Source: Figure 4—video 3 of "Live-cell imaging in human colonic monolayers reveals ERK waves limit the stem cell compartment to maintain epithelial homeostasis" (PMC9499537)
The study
The authors grow patient-derived human colonic organoids as flat monolayers and film ERK kinase signalling in single cells. Most experiments, presumably including this one, use GiLA1, a polyp-derived line. Its monolayers contain clusters of densely packed cells, called nodes, surrounded by less dense cells; no node is marked in this movie.

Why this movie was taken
To follow the ERK reporter after a drug applied to the whole culture. Organoids were treated with 100 nM PMA (a phorbol ester that acts on protein kinase C) for 5 min before imaging. Left: H2B-iRFP670, nuclei (purple; labelled Far Red). Right: the same field, ERK-KTR-mRuby2 (white; labelled Red). This reporter shuttles: mostly nuclear signal means low ERK activity, mostly cytoplasmic signal means high ERK activity. Images every 20 min for 120 min; no clock is printed, and the file repeats about 6 distinct images. Scale bar 100 µm. No untreated control is shown.

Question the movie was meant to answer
Does the location of the ERK reporter within cells change over time after PMA, and if so in which cells?

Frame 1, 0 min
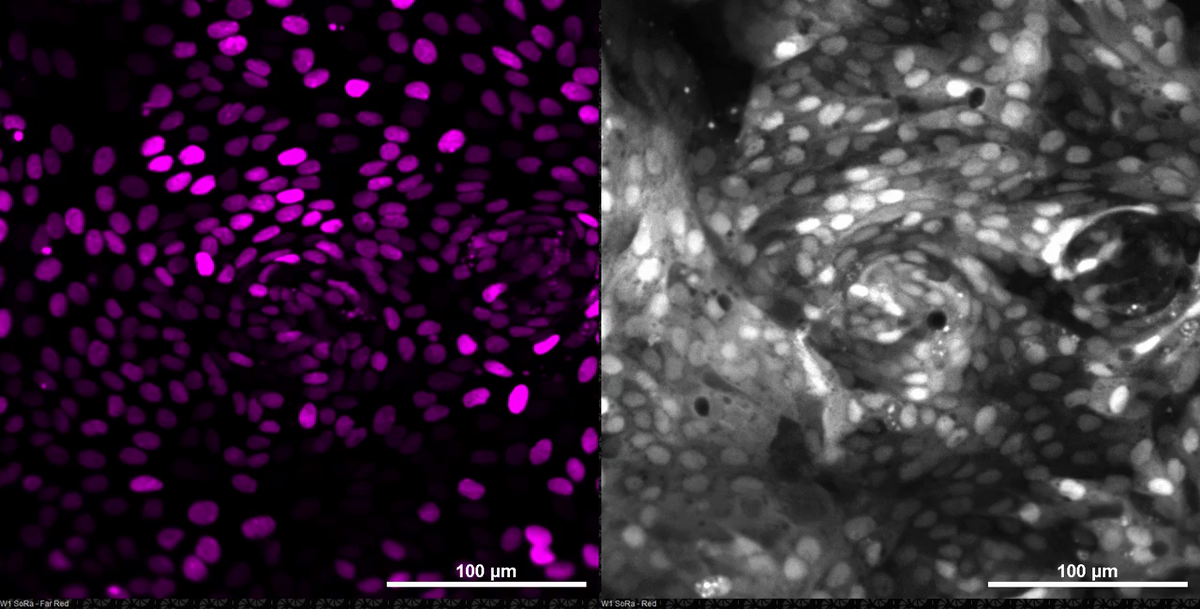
These are human colonic epithelial cells, probably the polyp-derived GiLA1 line, growing as a continuous sheet in which each cell reports its own ERK activity. Active ERK phosphorylates the KTR, which weakens its nuclear import and favours export; when ERK falls, phosphatases let the reporter return. Both moves are known to take minutes, so images 20 min apart can follow sustained changes but miss brief pulses. PMA mimics diacylglycerol and activates PKC. In other cells PKC feeds the RAF–MEK–ERK cascade, and can also trigger ADAM17 to shed EGFR ligands, which would spread the signal between neighbours. The experiment asks whether bypassing the cells' own upstream cues shifts ERK everywhere or only in some cells.

At this first image, about 5 min into PMA, ERK appears low in most cells: their nuclei hold more KTR than the surrounding cytoplasm. Cells on one flank show weaker contrast, suggesting intermediate activity, although overlapping cells could blur it. Overall brightness varies because cells express different amounts of reporter; only the nucleus-to-cytoplasm balance reports ERK. Elongated nuclei wrap around two crowded whorls, possibly nodes. Without a pre-drug image, an early PMA effect cannot be excluded.

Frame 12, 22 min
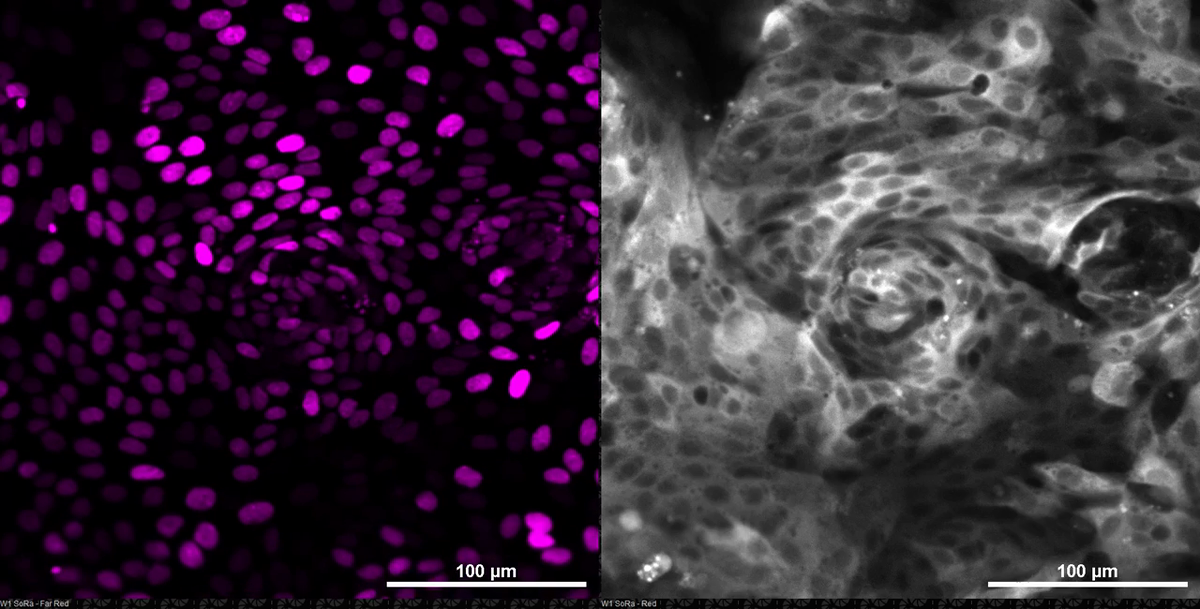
ERK has switched on across nearly the whole sheet. Cells that held the KTR in their nuclei at the first image now show dark nuclei ringed by bright cytoplasm. The H2B-marked nuclei have barely moved, so the reporter has relocated within the same cells. The first image therefore probably caught the sheet before most cells had responded.

The reversal includes both crowded whorls, the elongated cells around them and the flank that looked intermediate, so crowding does not prevent the response. PMA probably drives this through PKC into RAF–MEK–ERK, bypassing the local cues that normally make neighbours differ. Shed EGFR ligands could contribute, but a 20 min gap would hide any cell-to-cell spread. Without a control, a handling or medium-change response also remains possible.

A few scattered cells still show a bright, nucleus-like KTR signal; they may be weak responders, or rounded or overlapping cells.

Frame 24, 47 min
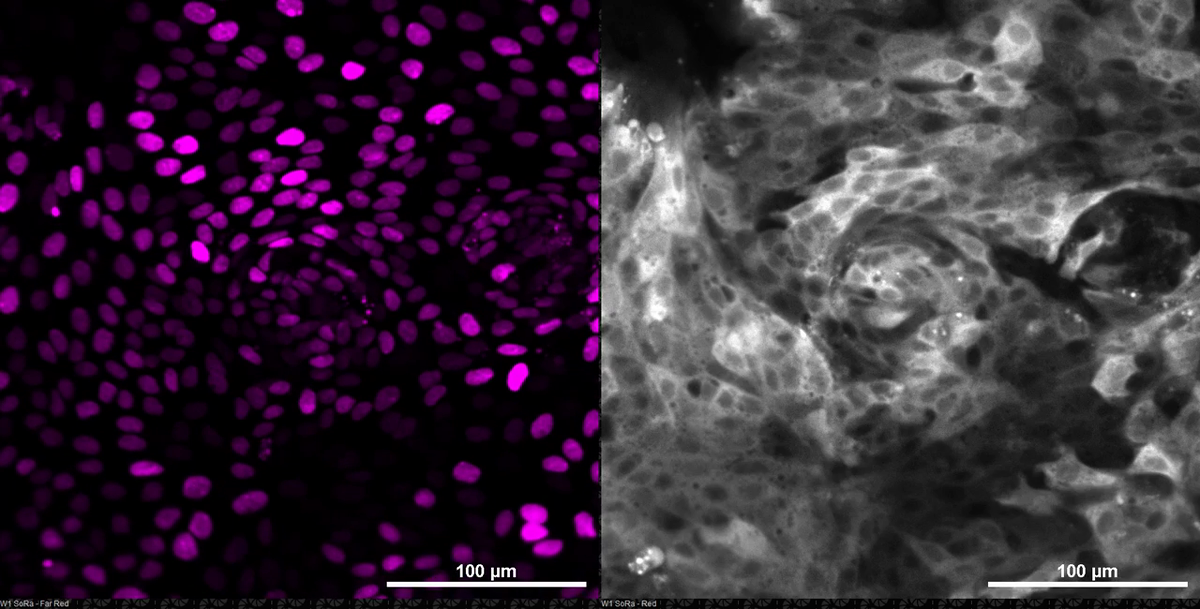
ERK remains active across most of the sheet about 25 min after the switch. Most nuclei still hold less KTR than their cytoplasm, both around the whorls and on the flank, so this is a sustained response rather than one short pulse. Continuing PKC activity probably keeps feeding RAF–MEK–ERK, because phorbol esters are broken down far more slowly than diacylglycerol. In many cells, though, the nuclei look less dark against the cytoplasm than at 22 min. Feedback phosphatases may be starting to pull ERK down, but changes in cell height or focus could also soften this contrast.

The cells are also changing shape. Several have sharper, more angular outlines, cells near the lower flank stand more apart from their neighbours, and small rounded bodies have appeared at the edge of the upper gap. The nuclei move only slightly. In other epithelia, PKC activation loosens junctions and remodels actin, so PMA may be doing this here, partly independently of ERK.

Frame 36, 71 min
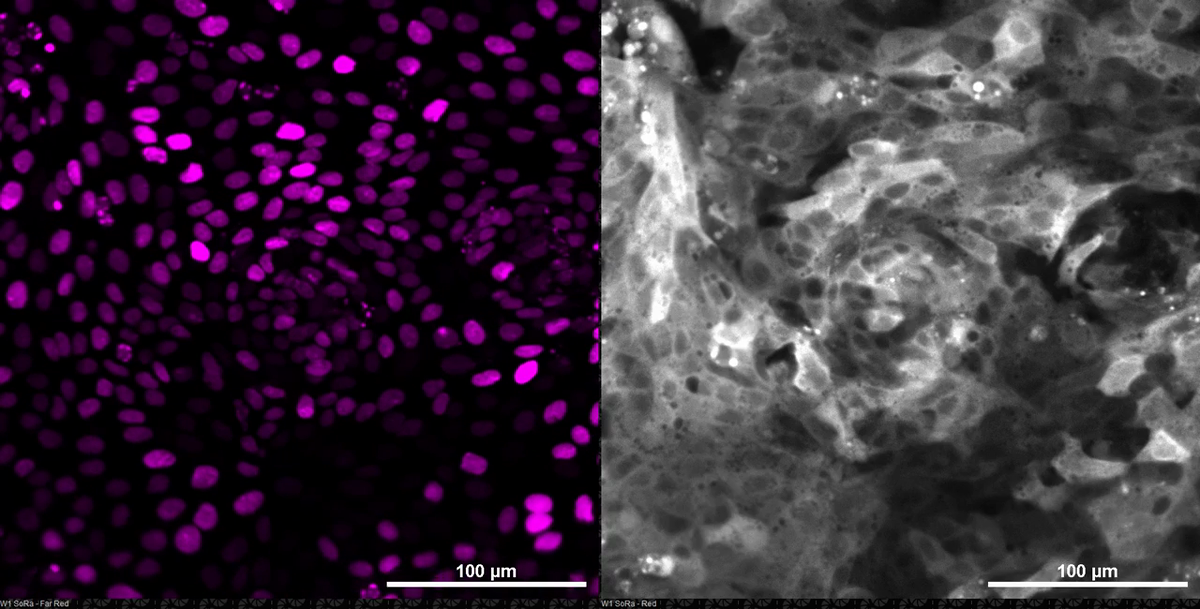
ERK stays on in most of the sheet two images after the switch, but the response has eased. The ratio of cytoplasmic to nuclear KTR falls in about 70% of cells that can be followed, from roughly 1.3 to 1.2. The drop is broad: it includes the lower flank, the sparser cells and the stretched bright cells above the central whorl, some of whose nuclei and cytoplasm are now nearly even. The whorl itself barely changes. Feedback phosphatases may be pulling ERK down, although thickening or overlapping cells could blur the same contrast. No broad return of the KTR to nuclei is visible.

Remodelling has gone further, and nuclei are moving more than before. Beside the whorl, a compact group of bright cells has broken up into angular cells around a new gap, while the cells along the left flank have drawn into a taut strand. Contraction and weakened junctions, probably downstream of PKC, would explain both. The whorl still has concentric layers, but nuclei around its edge have begun to shift outward by 2–3 µm. Clusters of small H2B-positive fragments have appeared at several sites, with more rounded bodies near the upper gap, suggesting that a few cells are dying. Without a control, PMA cannot be separated from imaging stress or ordinary shedding.

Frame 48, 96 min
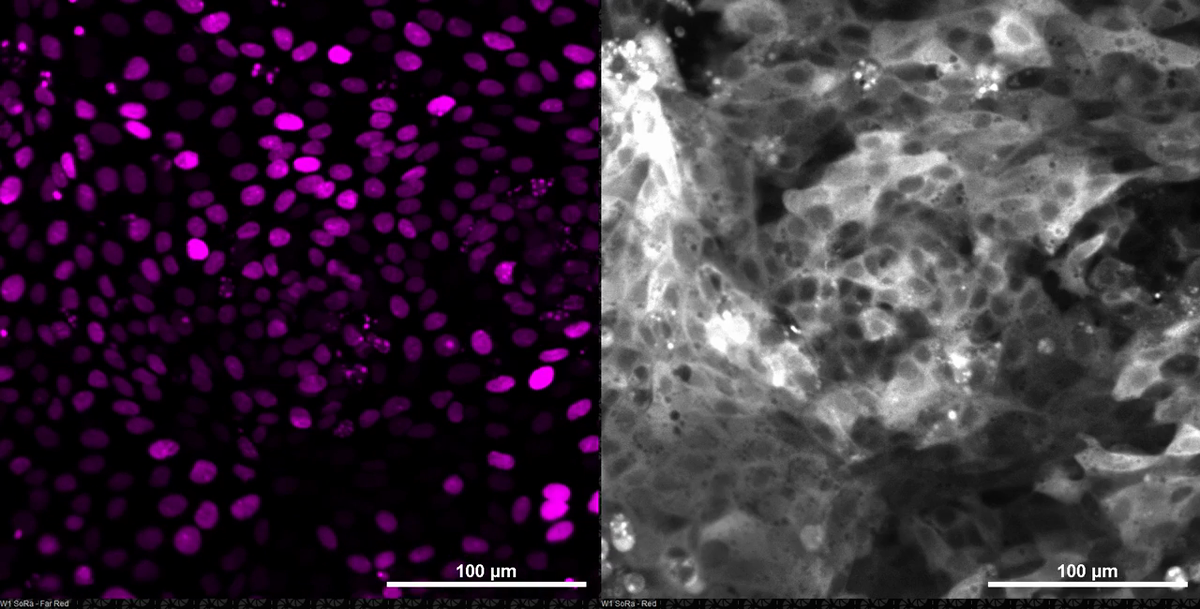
ERK stays active at least an hour after the switch, and the easing does not continue. The response recovers most clearly in the central whorl, where nearly nine in ten cells that can be followed now exclude the KTR from the nucleus more strongly than at 71 min. The stretched bright cells above it have not recovered: many of their nuclei remain faint. The lower flank also stays low, so partial feedback remains possible in both places. No broad return of the KTR to nuclei is visible. Persistent PKC input probably still outweighs the phosphatases.

The sheet is rearranging rather than simply tearing. The gap beside the whorl has closed as bright cells bunched into a compact mass, and the whorl's concentric layers now look more like a cobblestone of cells. Its cells are spreading: their nuclei have grown from about 60 to 70 µm² in outline and become rounder, and neighbours have moved from about 15 to 17.5 µm apart. Nuclei to its lower right have shifted about 7 µm and those on the left about 4 µm, in both cases partly outward. A focus change could alter nuclear outlines but not carry nuclei apart. Weakened junctions, or ERK-driven spreading, would allow this. New clusters of H2B-positive fragments beside the whorl, with bright rounded bodies in the KTR channel, suggest further cell death.

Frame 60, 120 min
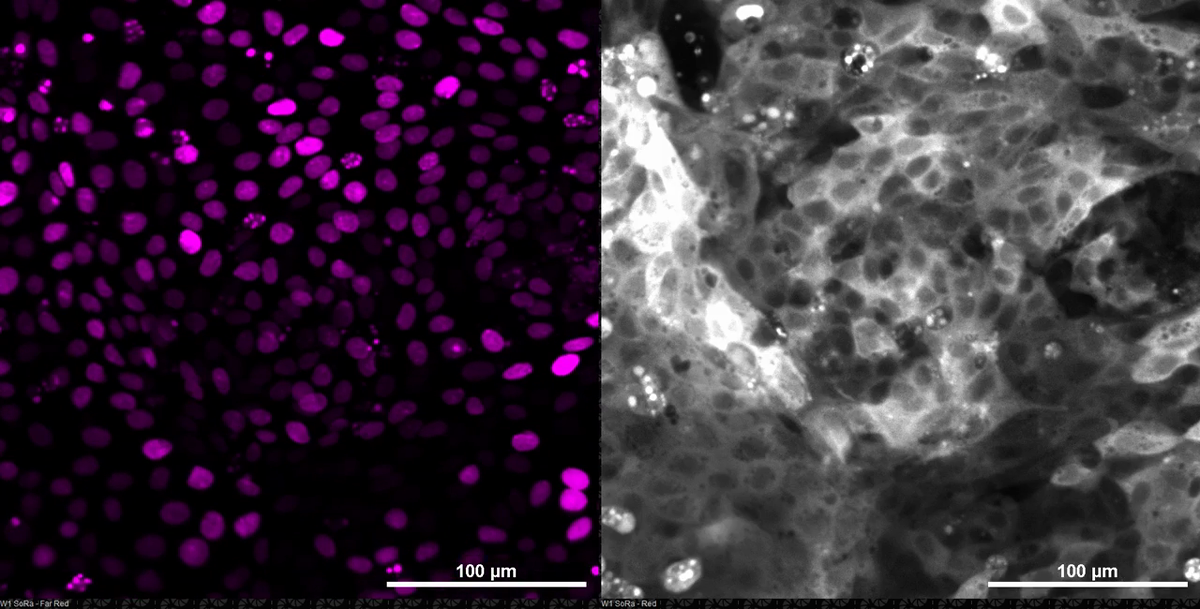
ERK stays active to the end of the movie, 80–100 min after the sheet had switched on. Around and above the central whorl, cells hold the KTR in their cytoplasm and nuclei stand out dark; the stretched cells above it have now regained most of the contrast they lost. The lower left flank has not: its cytoplasm-to-nucleus ratio is still about 1.2, against 1.4 when ERK first came on, so partial feedback remains possible there, though cell thickness could contribute. PKC-driven input apparently outlasts whatever negative feedback it induces, in crowded and sparse regions alike.

The crowding of the central whorl is largely gone. Its nuclei now have the same outline area as those in the rest of the sheet, about 70–75 µm², where they began near 50, and neighbours that started about 14 µm apart are now about 19 µm apart. Cells just outside it have moved some 9 µm outward since the start. The second whorl has also lost its concentric nuclei, though it is dimmer and scattered with fragments. If these were nodes, both are dissolving while ERK stays on. The stretched cells above have settled into a cobblestone, and the bunched bright cells have spread into a strip. Smooth, rounded borders edge the upper and right-hand dark regions, as expected if cells there pull under tension. Fragment clusters beside the whorl have largely dispersed while new ones appear elsewhere, so scattered death probably continues. Without an untreated control, neither remodelling nor death can be assigned to PMA.

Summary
Each cell in this colonic sheet reports its own ERK activity: active ERK phosphorylates the KTR and shifts it out of the nucleus, and phosphatases let it return. At 0 min, about 5 min into PMA, most nuclei held more KTR than their cytoplasm (median cytoplasm-to-nucleus ratio about 0.7), so ERK was low. By 22 min the ratio was about 1.3 and had risen in 98% of cells that could be followed, while their nuclei moved only about 2 µm relative to the sheet. PMA probably acts through PKC on RAF–MEK–ERK, perhaps helped by EGFR ligands, which PMA makes other cells shed within 15–30 min (PMC3046143). ERK then stayed on to the end. The ratio eased to about 1.2 at 71 min and partly recovered, mainly in and above the central whorl; the lower left flank stayed low. PKC input probably outlasted the feedback.

The sheet remodelled more slowly. By 71 min cells were angular and the left flank had drawn into a strand. From 71 min cells of the central whorl moved apart; by 120 min it was a cobblestone, and the second whorl had lost its layers too. H2B-positive fragments grew more numerous, suggesting scattered death. PKC effects on junctions and actin could explain the remodelling, but that is inference.

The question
Yes: the KTR moves from mostly nuclear at 0 min to mostly cytoplasmic by 22 min, and remains so in most readable cells to the end. The change occurs in nearly all of them, including both crowded whorls, the elongated cells around them and the sparser sheet. A few bright or overlapping cells cannot be scored.

The movie answers this clearly for the direction and breadth of the change; the 0 and 22 min frames show it best. It answers only partly for its cause and timing. There is no untreated control or pre-drug image, the onset falls within one interval, and six images 20 min apart span 100 min, so the later times may be overstated. Other movies of the study help, though they are not matched controls: an untreated monolayer kept its KTR nuclear and its node intact for over 2 h, and a vehicle-treated sheet showed a local, transient ERK wave. Neither resembles this sheet-wide, sustained switch.

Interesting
1. The crowded whorls disperse while ERK stays on. In the central one, nuclear outlines grow from about 50 to 75 µm² and neighbours move from 14 to 19 µm apart, mostly after 47 min, so the change follows ERK activation. Focus cannot explain nuclei moving apart. In another movie of the study a 1 min PMA pulse also broke up a node, while the KTR was back in many nuclei by about 6 h. I am sure of the dispersal, unsure of its cause. Test with z-stacks, junction and myosin markers, and PMA with or without PKC or MEK inhibitors.

2. H2B-positive fragments multiply from 71 min, though some were already present at 0 min, mainly in the whorls. Apoptosis is likely; whether PMA or imaging stress drives it is unknown. Test with a caspase reporter in treated and vehicle-treated sheets, with a caspase inhibitor and reduced light exposure.

3. Small dark, round spots dot the cytoplasm of many cells. Some are present from the start; they are most numerous at 71 min, about half as many again as at 47 min, and then decline. The rise is mainly in the upper sheet and the sparse lower right; the lower left flank has many but hardly gains. They could be KTR-excluding vacuoles or macropinosomes, since PMA triggers macropinocytosis within minutes in colorectal cancer cells (PMC10615368). My confidence is low, because focus affects their visibility. Test with fluorescent dextran uptake, lysosome dyes and a macropinocytosis inhibitor.

